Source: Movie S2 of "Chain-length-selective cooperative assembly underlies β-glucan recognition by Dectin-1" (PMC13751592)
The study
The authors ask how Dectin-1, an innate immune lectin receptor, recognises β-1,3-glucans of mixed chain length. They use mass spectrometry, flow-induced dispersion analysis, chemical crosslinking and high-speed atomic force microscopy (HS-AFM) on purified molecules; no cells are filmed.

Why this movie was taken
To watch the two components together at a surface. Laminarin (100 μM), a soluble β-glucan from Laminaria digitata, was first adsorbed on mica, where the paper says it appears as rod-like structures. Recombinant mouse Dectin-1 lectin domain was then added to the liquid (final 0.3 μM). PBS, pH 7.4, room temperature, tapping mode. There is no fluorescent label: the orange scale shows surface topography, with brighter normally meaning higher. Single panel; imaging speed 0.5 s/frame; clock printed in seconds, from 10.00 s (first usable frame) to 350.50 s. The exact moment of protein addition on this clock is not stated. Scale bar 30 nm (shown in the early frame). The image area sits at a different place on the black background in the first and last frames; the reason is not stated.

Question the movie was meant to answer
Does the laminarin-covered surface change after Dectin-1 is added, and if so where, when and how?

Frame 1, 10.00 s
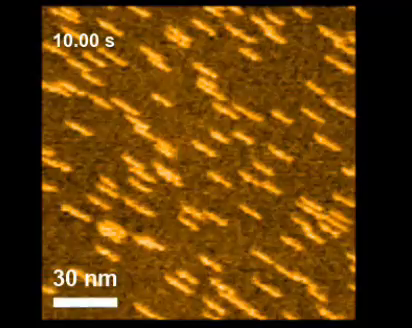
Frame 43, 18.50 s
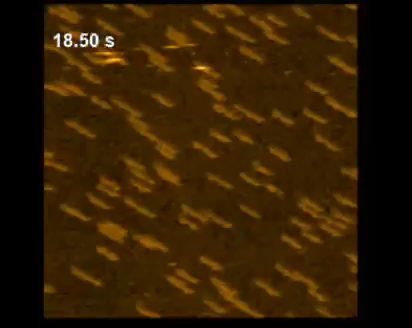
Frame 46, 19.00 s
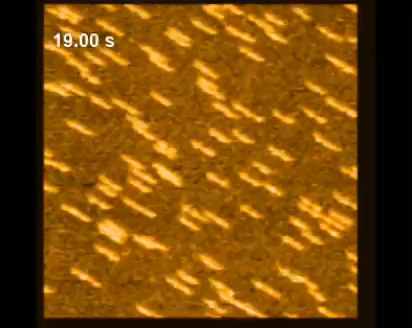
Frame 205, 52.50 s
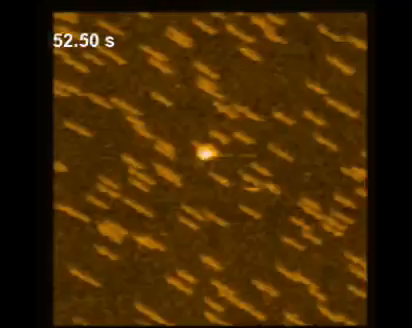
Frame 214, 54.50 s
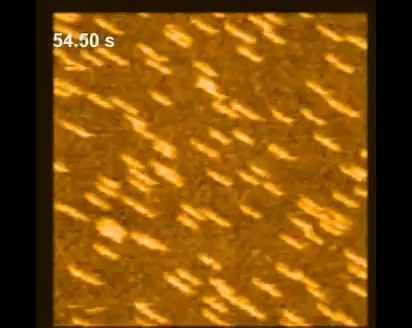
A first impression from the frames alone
Capture keeps accelerating although visible ligand does not increase. Seen (notes' counts): visits rise from about 0.3 to 6 per second, with a steep part after about 326 s, while over half the visits still appear in one sampled scan. Visible rods are constant or decreasing. Simple binding to fixed sites from well-mixed protein should slow towards a plateau (established knowledge). Inference: either protein is still mixing into the imaged volume, or something autocatalytic is happening, such as soluble oligomers forming with desorbed laminarin, or bound domains recruiting others.

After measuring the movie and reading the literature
Protein keeps landing faster, probably still mixing in
In one recording, an immune receptor landed on a sugar-coated surface ever faster for almost six minutes after it was added, also far from receptors already bound, which suggests, without proving, that protein was still reaching the surface.

What cannot be settled here comes first. There is one laminarin time course, no premixed or flow control, and no laminarin-only movie, so protein at the surface was never measured. The cause below is inferred.

The acceleration itself is seen. With per-frame brightness scaling removed, blobs per scan go from under one before 90 s to about two at 150-230 s and 23 in the last 20 s. The slope pauses at 190-230 s, then climbs to 0.08, 0.17 and 0.55 per second; a fixed patch of surface agrees. Visible rods do not increase. The reader's claim that over half of visits last one scan fails late: 39% are new at 330-351 s.

The reader offered mixing or autocatalysis. If bound domains recruited others, arrivals should gather near bound ones as coverage grows. The near-to-far ratio instead falls from 4.2 to about 1.15, although near arrivals still exceed a time-shifted control in five of six windows. The 599 arrivals at least 20 nm from any blob in the preceding sampled scan rise about 45-fold. The 511 brief streaks on bare mica, in blob-free scan lines, rise 38-fold. Events thus multiply where no neighbour was seen, and streaks where no rod is visible. With dwell times of 0.44-5 s from the paper, occupancy at constant protein should settle within seconds, so a rise over 340 s most simply means more protein arriving. The clock is time since addition.

Several measurements pull the other way. After the splice streaks rise 9-fold and isolated arrivals 16-fold, and between 150-190 and 230-270 s streaks stay flat while isolated arrivals triple. Late streaks are few (19, then 10). A simple diffusion front fits worse than an exponential. The top third of the field drops in the last window. Isolated blobs keep their size to 300 s and then look larger, so late soluble oligomers remain possible. I put supply as main driver at 0.7.

Movie S4 and Fig. S4A show a similar lag and rise on another glucan. The source says only that spots gradually increased, with stills. The nearest paper, on cytochrome c, reports a 340 s delay ascribed to diffusion, transient visits, then an exponential rise read as cooperative. This is a new case of that pattern. The practical point is narrow: this movie's rise is not by itself evidence of cooperative assembly. The paper's dwell-time evidence is not tested here.

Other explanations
1. Recruitment by bound neighbours as main driver (about 0.08). For: near share, observed vs time-shifted control, 0.175/0.050, 0.085/0.060, 0.212/0.123, 0.286/0.234, 0.335/0.336, 0.535/0.429 (the last control had fewer blobs, 18.5 vs 23.1); 331 near of 1010 near-plus-far arrivals. Against: relative excess shrinks as the rise steepens; isolated arrivals and mica streaks rise too. Limits: 'near' was by distance, not by same rod; neighbours in unsampled scans or in the same scan were not excluded; one molecule hopping looks the same.
2. Soluble oligomers with desorbed laminarin as main driver (about 0.08). For: would raise events everywhere; visible rods fall late; isolated blobs reach 3.67 rod units and 67 nm2 by 330-351 s. Against: height 3.2-3.4 and area about 55 nm2 stay flat from 130 to 300 s while arrivals rise severalfold. Not excluded.
3. Imaging change: tip, force, scan noise (about 0.10). For: streaks can be scan noise; scan quality worsens at the end. Against: autoscaling is normalised out, the fixed region agrees, full blobs rise as well as streaks.
4. Other, including new sites invisible on mica (about 0.04).
Separate contributor: longer stay beside neighbours, reported by the source. Share seen again in the next scan rises 0.39 to 0.61 from 130 s on, about 1.6-fold; this acts on occupancy, not on isolated arrival.

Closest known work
PMC4324961 (opened, passages) is nearest: HS-AFM of cytochrome c on a coated electrode. Adsorption starts about 340 s after injection, ascribed to diffusion to the surface; early molecules vanish quickly; then roughness rises exponentially, read as cooperative, then saturates. Same: delay, transient visits, accelerating rise over minutes. Differs: electrode, not glycan rods; saturation reached. Left as new here: the same pattern for Dectin-1 on laminarin, plus separation of isolated from neighbouring arrivals.
PMC7545167 (opened, passages): HS-AFM septin growth peaking near 80 s, with templating; stable filaments.
PMC7496922 (opened, passages): the scanning tip dissociates bound protein and hinders binding; no accelerating arrival in passages read.
PMC4634505 (opened, passages): model of diffusion-limited adsorption with early rising rate while protein is secreted; not AFM.
PMC13751592: source, opened.

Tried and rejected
Autoscaling, frame drift and threshold choice as causes of the rise: normalised heights, a fixed region and two detection settings agree. Simple erfc front and 3-D point source: worse than an exponential, so no transport law is claimed. First blob counts overcounted rod-edge residuals late; tightened. S4 streak count not brightness-normalised, directional only. Failed scripts rerun.

